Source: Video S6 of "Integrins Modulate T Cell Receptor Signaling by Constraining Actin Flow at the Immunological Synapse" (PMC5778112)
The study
The authors let T cells spread on artificial stimulatory surfaces that stand in for an antigen-presenting cell, and test how binding of integrins to their ligands relates to actin behaviour and T cell receptor signalling at the contact site (the immunological synapse).

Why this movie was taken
It is one of a set (Videos S4-S7) comparing primary human CD4+ T cell blasts on glass coated with different ligands. Here the coverslip carries immobilised anti-CD3 antibody (OKT3, which engages the T cell receptor complex) plus ICAM-1, the ligand of the integrin LFA-1. The cell expresses GFP-Lifeact (green), which labels F-actin. Single panel, spinning disk confocal, each frame rendered from three planes 0.25 µm apart near the coverslip. Imaging began 3-5 min or more after cells were added; frames were taken every 1-2 s for 4 min (121 frames suggests about 2 s; no clock is printed). Playback is 20x real time. Scale bar 10 µm. The authors call the outer 20% of the contact radius the lamellipodial region.

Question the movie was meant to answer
How does the actin network at the contact behave over time when ICAM-1 is present with anti-CD3, and does it move, in what direction and how fast?

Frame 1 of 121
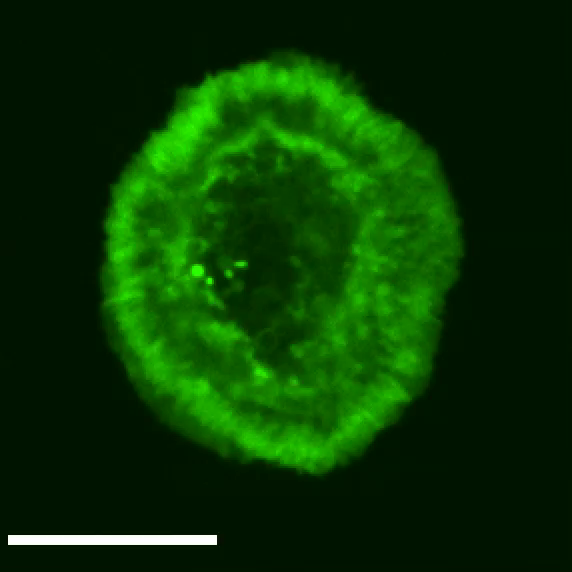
This CD4+ T cell blast has already spread into a mature synapse-like contact, about 17 by 20 µm, pressing itself flat against a surface that stands in for an antigen-presenting cell. Anti-CD3 triggers the T cell receptor complex, and ICAM-1 engages LFA-1, which couples through adaptors such as talin to F-actin. In T cells generally, receptor signalling drives Arp2/3-dependent branched polymerisation at the edge; the new network is then pushed inward, myosin II organises actin into concentric arcs further in, and filaments disassemble near the centre. Integrins bound to fixed ligand can act as a clutch, resisting that flow and bearing its force. The movie tests how the network moves with this clutch available.

Lifeact shows the three expected zones. A dense, finely ruffled F-actin rim encircles the cell, consistent with a lamellipodium all the way round rather than the single leading edge of a migrating cell. Inside it lies sparser actin with curved bundles bordering the centre, probably actomyosin arcs, clearest along one side. The centre is actin-poor, the usual site of secretion in a synapse. The few bright puncta at its margin may be actin-coated vesicles or reporter aggregates. One frame cannot reveal flow.

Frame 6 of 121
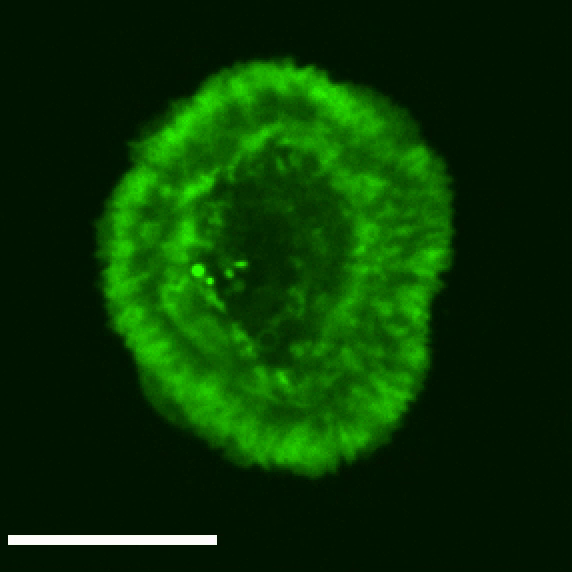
The T cell keeps its synapse in place while actin streams through it from the rim toward the centre. Over roughly 10 s, fine Lifeact features move inward all round the cell, at about 0.1 µm/s in the lamellipodial region, 0.06 µm/s in the sparser zone inside it and 0.02-0.03 µm/s where the arcs lie. Centripetal flow that slows as it goes would fit polymerisation pushing at the edge and compaction or disassembly further in.

The clearest arc splits at its apex. One limb drifts about 0.3 µm toward the centre, close to the slower inner rate, spreading and fading while a neighbouring bundle brightens along the central margin. Probably myosin II is gathering filaments into bundles while others disassemble or lose their cross-links; the cause is not visible.

The edge advances about 0.5 µm at one shoulder and pulls back as much along the adjacent flank, which suggests local, unsynchronised bouts of polymerisation and retraction. The bright puncta stay fixed while actin flows past them, so they are not carried along, and immobile aggregates now seem likelier than actin-coated vesicles. Whether LFA-1 is restraining the flow cannot be judged without the comparison cell.

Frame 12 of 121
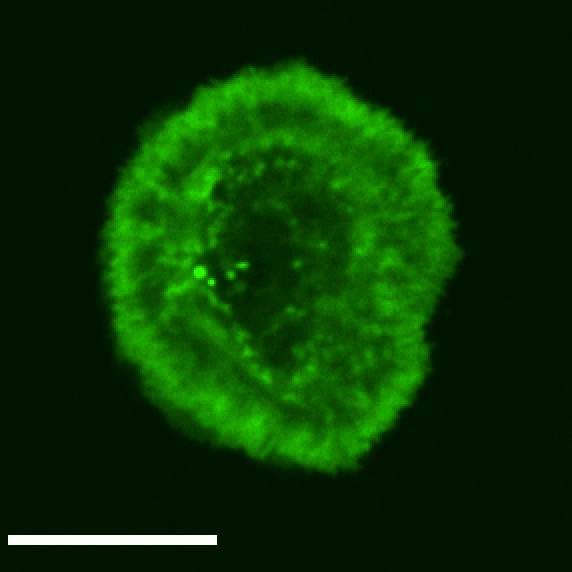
The T cell keeps feeding actin inward from its ringed edge while it reorganises the bundles that the flow reaches. Over about 12 s, features cross the outer zone at 0.07-0.12 µm/s and slow to about 0.03 µm/s near the central margin. On the far side of the centre from the fixed puncta, radial streaks run inward from the rim at first, then dissolve into a more diffuse, granular network. Here the edge pushes out at one point and dents just beside it, while the pole opposite the apex pulls back about 0.5 µm, again suggesting local imbalance between polymerisation and retraction.

Over the apex, the split arc gives way to a smoother, more continuous one, and the actin inside it breaks into a row of small foci. Another beaded line develops along the central margin beyond the fixed puncta, outlined by an actin-poorer gap from the rim. Probably myosin II and crosslinkers gather incoming filaments into arcs, while older actin severs or loses cross-links at the centre. Alternatively, the foci are new Arp2/3-nucleated patches.

The arcs hardly change radius although actin keeps arriving from outside, so they mark a place where flow slows and material turns over, not a rigid ring.

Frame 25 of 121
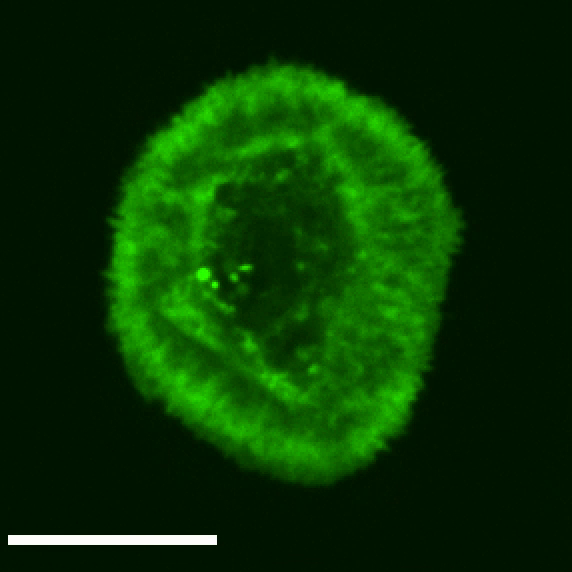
The T cell is consolidating the actin around its synapse centre into straighter, more continuous bundles. Over about 26 s, the diffuse arc at the apex narrows and brightens, mostly in the last 8-10 s, and bundles strengthen along both flanks. They now meet at corners, giving the actin-poor centre a polygonal outline. Straight segments suggest tension, probably from myosin II pulling on cross-linked filaments held at adhesive points; neither myosin nor LFA-1 is visible. Alternatively, filaments simply align and cross-link in place. Meanwhile, many foci inside the apex arc fade, consistent with disassembly there.

The edge dent on the flank opposite the bright puncta fills in late, and radial streaks reappear behind that edge, so their earlier loss was temporary. Local retraction there has probably given way to renewed polymerisation.

The apex arc stays near its earlier radius while sharpening, although actin outside it keeps moving inward at about 0.08 µm/s. Inflow is therefore balanced there by compaction and turnover. The puncta shift together by only about 0.2 µm, far less than the roughly 2 µm that actin outside the arc would cover in this time, so they are not coupled to the flow.

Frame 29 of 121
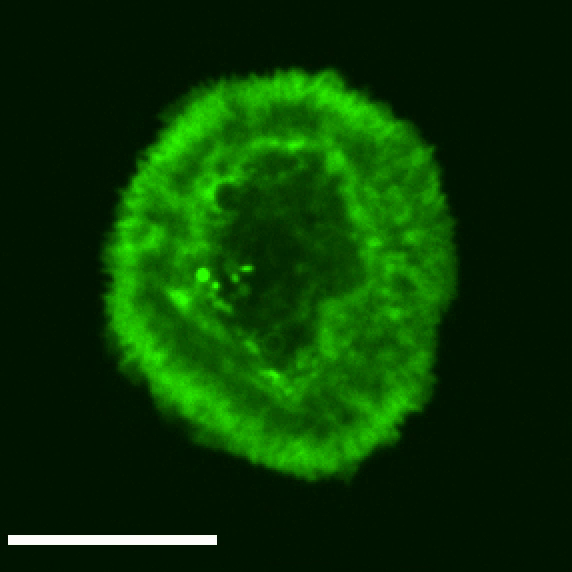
The T cell is drawing actin bundles in toward the synapse centre and compacting them as part of the inward flow that runs round the whole contact. Over about 8 s, the bundle running past the puncta narrows and its outer side shifts inward by about 0.5 µm, widening the actin-poor gap behind the rim. That is 0.06 µm/s or a little more; actin in the surrounding outer zone moves at 0.08-0.09 µm/s, so most of the shift is probably transport and not just narrowing. One end condenses into a bright wedge, probably through myosin II contraction or crosslinking, perhaps at an adhesion holding that end.

At the apex, one limb of the arc bends inward and joins the central margin while the foci inside it fade, consistent with incoming bundles replacing older actin as it disassembles.

On the flank opposite the puncta, radial streaks again break up into foci, and a block of actin spreads into the centre. The apical edge retracts about 0.3-0.4 µm as thin protrusions appear elsewhere along the rim, so polymerisation and retraction remain locally controlled.

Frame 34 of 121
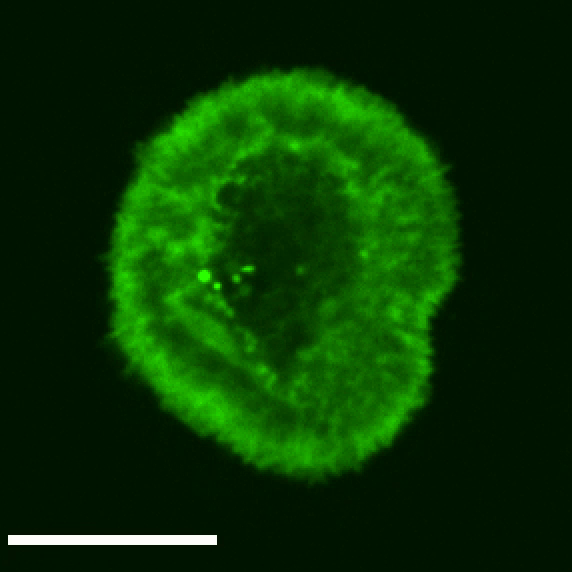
The T cell is dismantling some of the tense arcs it had just compacted while the inward flow delivers their replacement. Over about 10 s the bright wedge beside the puncta fades away without moving, so any adhesion holding it was short-lived. The compact bundle there loosens into beads along the central margin. Parallel strands appear on its rim side, in the formerly actin-poor gap, and draw inward at about 0.1 µm/s as they merge into a broader band. Older filaments probably lose cross-links or are severed at the margin as newer ones arrive and are gathered, perhaps by myosin II.

The apex arc also dims and breaks up, and the centre loses its polygonal corners, consistent with relaxed tension.

On the flank opposite the puncta, the edge dents by roughly 0.4 µm while the margin beside it holds or advances. Radial streaks replace foci behind both regions, so streaking does not by itself mark protrusion; local pulling or reduced polymerisation could cause the dent.

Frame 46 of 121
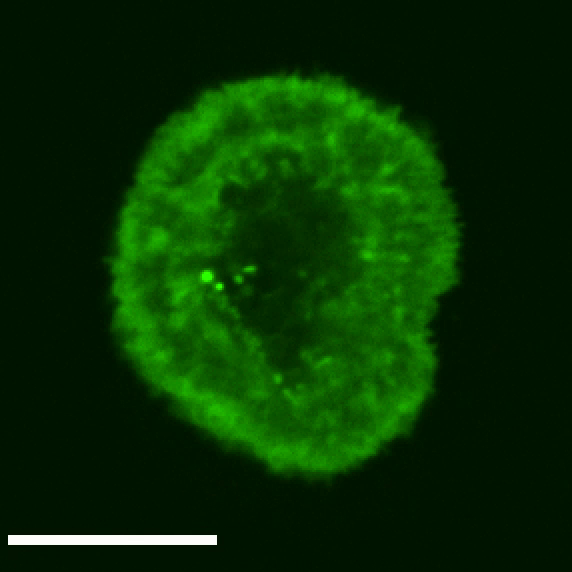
The T cell turns over its inner actin bundles within seconds as successive bands ride the inward flow. Over about 24 s, the band beside the puncta shortens and frays at the central margin. From about half way, another set of strands sets out from the gap behind the rim and travels inward by more than 1 µm at about 0.1 µm/s, then spreads into a diffuse mesh that fills much of the gap. Bundles here seem to be gathered from flowing actin and lost where the flow slows, through disassembly or loss of cross-links.

The apex arc sharpens again within about 4-6 s, so its earlier dimming was not lasting relaxation. It then breaks into foci along the central margin, and a smoother band lies outside them, probably newer actin replacing old.

On the opposite flank, the dent partly fills and then returns to at least its former depth, while streaks and foci persist behind the edge, consistent with continued local switching between protrusion and retraction. The general late dimming could be bleaching or focus, so it does not establish F-actin loss.

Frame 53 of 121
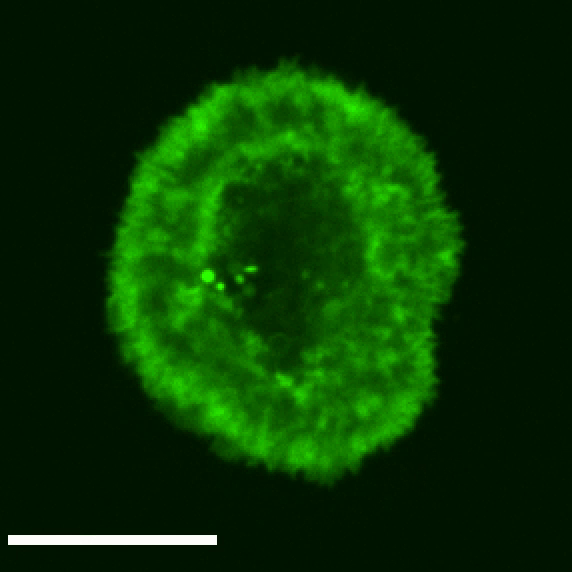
The T cell shifts protrusion round its edge while inward-flowing actin is rebuilt into bundles along the central margin. Over about 14 s, the rim advances roughly 0.4 µm at the apex and 0.3-0.4 µm along the far end of the puncta side, but draws back about 0.5 µm at the shoulder beyond the apex. The dent on the far flank only partly fills and contact area hardly changes, so polymerisation and retraction still balance overall.

The beaded line beyond the puncta breaks up. Short radial strands then fan out toward the nearby pole, and foci at their inner ends gather into a bright cluster at the narrow end of the centre. Actin outside them moves in at about 0.08 µm/s and slows to about 0.02 µm/s at the margin, so the cluster looks like a pile-up where the flow stalls, perhaps helped by myosin II. A smooth bundle also forms between the apex arc and the puncta, while streaks on the opposite flank become a granular mesh with a short bundle at its inner border.

Lifeact brightens everywhere in the last few seconds, so the earlier dimming was not simply bleaching; focus or illumination probably contributed, and the late brightening need not mean more F-actin.

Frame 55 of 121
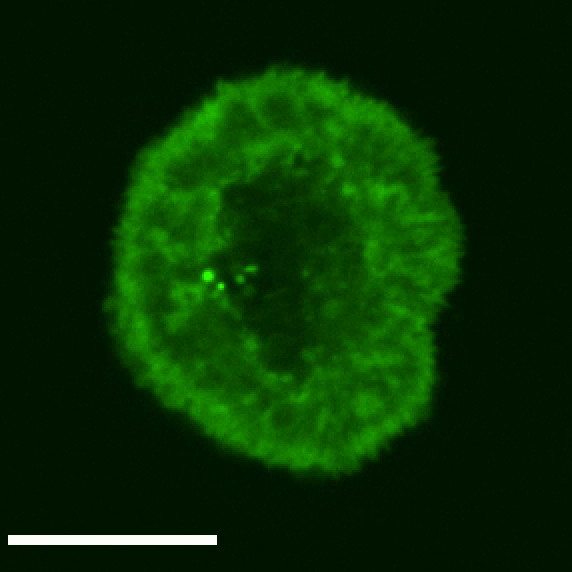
The T cell begins to loosen the bundles it had just gathered around the synapse centre, although part of the change is optical. Within about 4 s, the smooth bundle between the apex arc and the puncta loses its outline and becomes a broader, weaker band. The cluster at the narrow end of the centre breaks into smaller foci, and the oblique strand leading to it fades. Severing or loss of crosslinks may now outpace gathering here, even as actin from further out keeps arriving at about 0.08 µm/s.

The edge shifts by no more than about 0.2 µm at the apex and the opposite pole, too little to separate from the dimming. On the flank opposite the puncta, the bulge holds and radial streaks sharpen behind it while the adjacent dent becomes more distinct, so edge control remains local.

Lifeact dims by about a fifth across the whole cell, puncta included, so the previous brightening was probably a focus or illumination change; the altered bundle shapes are stronger evidence of remodelling than their brightness.

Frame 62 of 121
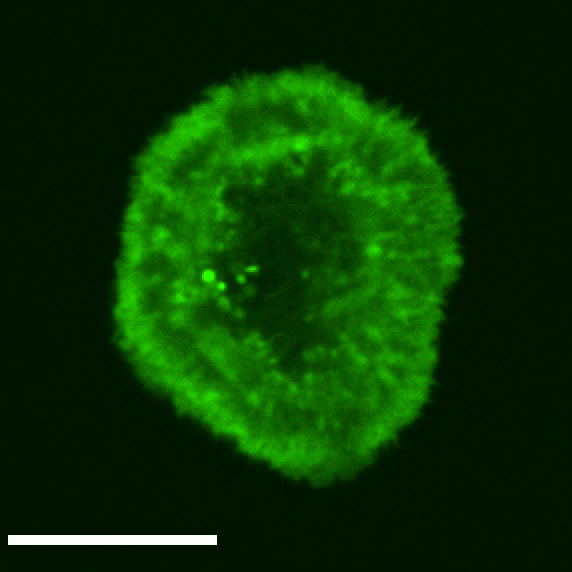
The T cell gathers a new actin arc at the apex while the older network beside the puncta crumbles at the central margin. Over about 14 s, the diffuse apical actin aligns into a narrow, nearly straight band, mostly in the last 6-8 s, close to where earlier arcs formed. Actin outside it flows in at about 0.08 µm/s, more than twice the speed further in, so the arc lies where the flow slows; myosin II probably bundles incoming filaments there.

Between the apex and the puncta, the network's smooth inner border bulges about 0.5 µm into the centre, then frays into small foci. A short chain of foci also appears just beyond the puncta and then stays put. This fits inward delivery ending in severing or disassembly at the margin.

The edge advances about 0.3 µm at the pole opposite the apex and fills part of the dent, while the flank near the puncta retracts about 0.3 µm and notches form on one apical shoulder and beyond the dent. Protrusion is thus redistributed around the rim, with little net spreading.

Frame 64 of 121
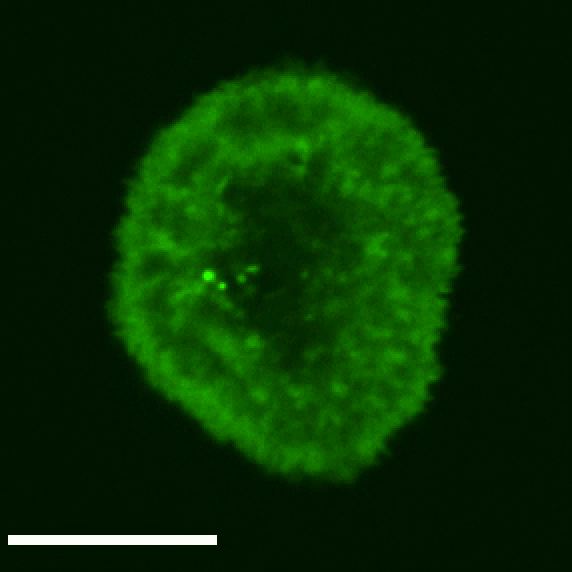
The T cell keeps its apical arc and inner foci in place over these 4 s, and most of the apparent loosening arrives in the last 2 s with a dimming of the whole cell. The arc broadens and loses contrast, but it and the small actin-poor gap at its inner edge barely shift. Even the fixed puncta lose more than a quarter of their brightness, so defocus explains the blurring better than disassembly does. Inward flow continues around the contact at about 0.08 µm/s outside the arcs.

On the flank opposite the puncta, radial streaks look more like a granular mesh and the short oblique bundle at its inner border fades. Toward the pole opposite the apex, a few separate foci stand out, perhaps remnants of severed filaments or new Arp2/3-nucleated patches. Some remodelling may be real, but it cannot be separated from the focus change here.

The apical-shoulder notch fills by about 0.3 µm and the flank near the puncta regains a similar distance, so its retraction was brief and local polymerisation has probably resumed there.

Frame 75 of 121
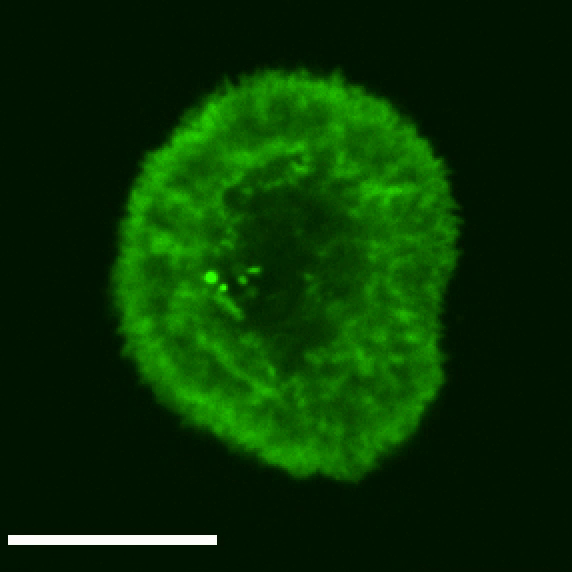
The T cell is building finer bundles from actin that flows in past the rim. Over about 22 s, the chain of foci beside the puncta fuses into a short straight rod, and further along that flank the broad band gives way to long, narrow strands that form in the gap behind the rim and move toward the centre at about 0.1 µm/s. Crosslinkers and myosin II probably align filaments as they travel. The rod shifts no more than the puncta do, about 0.1 µm, although flowing actin passes close by, so it may be anchored; no adhesion is visible.

At the apex, the arc regains its sharp outline at almost the same radius, while a beaded line separates along its inner side within the first 4-8 s and persists. Actin outside the arc keeps arriving at about 0.08 µm/s, so the arc is replenished as it holds its place, and the inner foci may be older actin breaking down.

Radial streaks return on the opposite flank. The dent there deepens by about 0.4 µm, and the apical edge ends about 0.3 µm further in, so protrusion and retraction still alternate locally. Much of the detail returns as Lifeact brightens, so the preceding loss was partly focus.

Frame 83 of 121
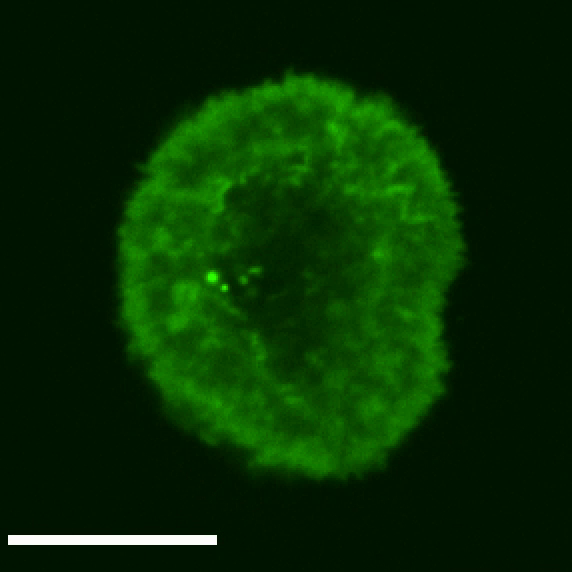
The T cell carries its narrow strand on the puncta side inward and dissolves it at the central margin. Over about 16 s the strand can be followed as it moves roughly 1 µm toward the centre, at about 0.1 µm/s at first and then more slowly, broadening before a thin beaded line is left near the margin. A bundle can therefore travel with the flow and come apart where the flow stalls. The short rod thins without moving, so any anchoring does not keep it fully assembled.

Meanwhile a dense patch grows between the puncta and the rim, perhaps local polymerisation or crosslinking. Between apex and puncta, actin condenses into a curved bundle around a small bay of the actin-poor centre. On the opposite flank, streaks rearrange into sharp, angled strands, suggesting local bundling or tension.

The edge pulls back about 0.5 µm beside the apex and 0.3 µm beside the puncta, while the opposite flank advances about 0.3 µm and the pole opposite the apex extends a faint fringe, so protrusion stays unsynchronised. The abrupt final dimming spans the whole cell and is probably focus or illumination.

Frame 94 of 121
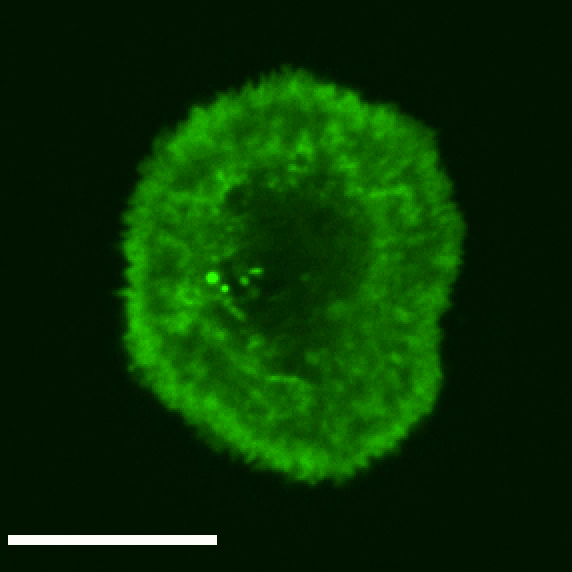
The T cell gathers scattered actin on the puncta side into a new arc nearer the synapse centre. Over about 22 s, foci toward the pole opposite the apex cluster, then align within the last 4 s into a thin, curved bundle. It lies roughly 0.8-1 µm inward of where the foci began, about 0.04 µm/s if they supplied it. That fits the flow around it, which falls from about 0.07 µm/s outside the arcs to 0.02 µm/s at the margin. The foci merge and change shape, so their own speed is less certain than the direction. Myosin II and crosslinkers probably gather them.

The dense patch behind the puncta breaks into granules, and the curved bundle around the central bay crumbles to foci, suggesting severing or lost crosslinks. The short rod stands out again at its old position, so its earlier fading was probably partly focus and it may indeed be anchored.

On the opposite flank, most angled strands return to radial streaks. A faint lobe appears briefly beyond the rim on the puncta side, then gives way to a dense, ruffled edge. The abrupt whole-cell brightening at the end need not mean more F-actin.

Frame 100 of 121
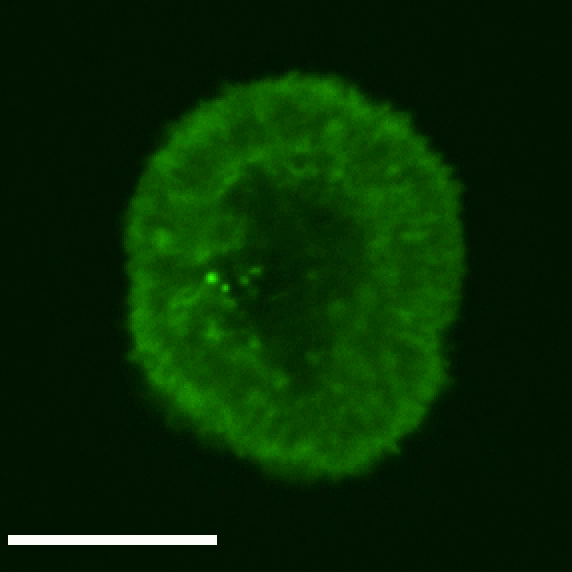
The T cell breaks up the arc it had just gathered while the flow brings a thicker bundle in behind it. Within 2-4 s the thin arc fragments into foci, and by about 8 s an oblique bundle has sharpened from a diffuse band next to its remains. Actin in this band creeps inward as it tightens, and the outer zone as a whole moves at about 0.08 µm/s, so the bundle is probably compacted from incoming filaments by crosslinking or myosin II.

At the apex, scattered actin joins into a curved arc with foci inside it, again near the radius of earlier arcs. The short rod shrinks to a focus before the cell dims, so this loss looks real and any anchoring was not enough to preserve it.

The apical edge changes unevenly and by less than 0.4 µm, while the opposite flank smooths as its dent fills by about 0.5 µm, consistent with local edge control. In the last 2 s the cell loses a third of its signal and the fixed puncta about half of theirs, so the bundle's sudden loss of contrast is probably focus, not disassembly.

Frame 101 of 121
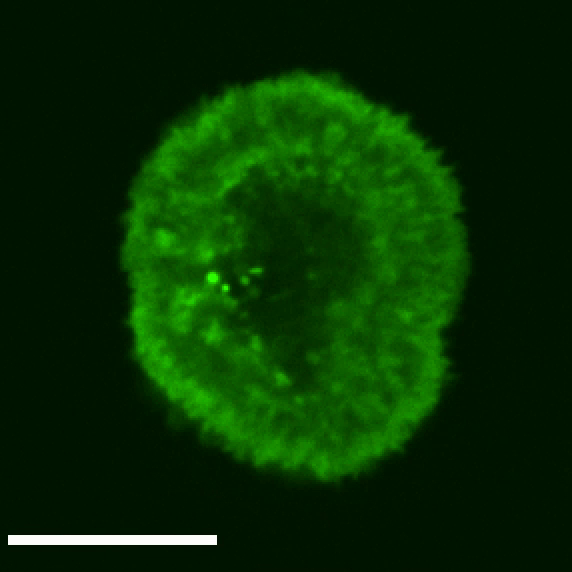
The T cell keeps its synapse architecture over these 2 s, and most of the apparent change is the Lifeact signal recovering across the whole cell. The fixed puncta brighten along with the rim, which again points to focus or illumination rather than a burst of polymerisation. The apex arc and the chain of foci along the central margin return at almost the same positions. Flow in the arc zone would move them only about 0.1 µm and flow outside it 0.15-0.2 µm, so their stillness is expected even while actin keeps moving.

Some remodelling may be real. Beside the puncta, a thin oblique strand becomes a clumpy patch, and toward the pole opposite the apex separate foci stand out where a continuous bundle ran before the dimming. Only a little over half of the lost signal has returned, however, so the bundle may still be hidden by focus. The rim's fine ruffles reappear too, and its edge shifts by too little to separate from brightening.

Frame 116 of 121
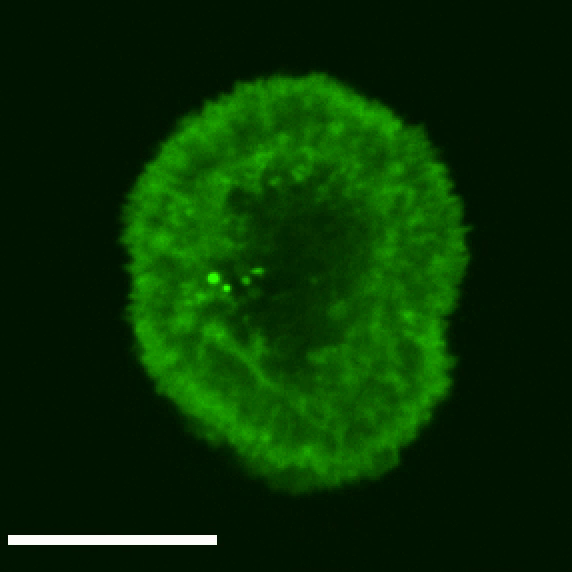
The T cell keeps rebuilding its inner arcs from successive bundles that form near the rim and flow toward the synapse centre. On the puncta side, a bright oblique bundle sharpens along the central margin within about 4 s and frays by about 10 s. Later strands appear behind the rim and move inward at about 0.1 µm/s, and a thin forked strand stands out at the end. It lies about 0.7 µm nearer the rim than the first bundle did, so it is newer actin, probably bundled by crosslinkers and perhaps myosin II while it travels.

The apex arc likewise lengthens over its row of foci, then breaks into a granular network, while actin outside it still arrives at about 0.08 µm/s.

In the last 6 s, the pole opposite the apex extends a faint lobe about 0.6 µm past the dense rim, probably a thin, actin-sparse protrusion. The opposite-flank dent fills, then partly returns, consistent with continued local edge control. Several brief dimmings midway, each affecting the whole cell, are probably largely focus or illumination.

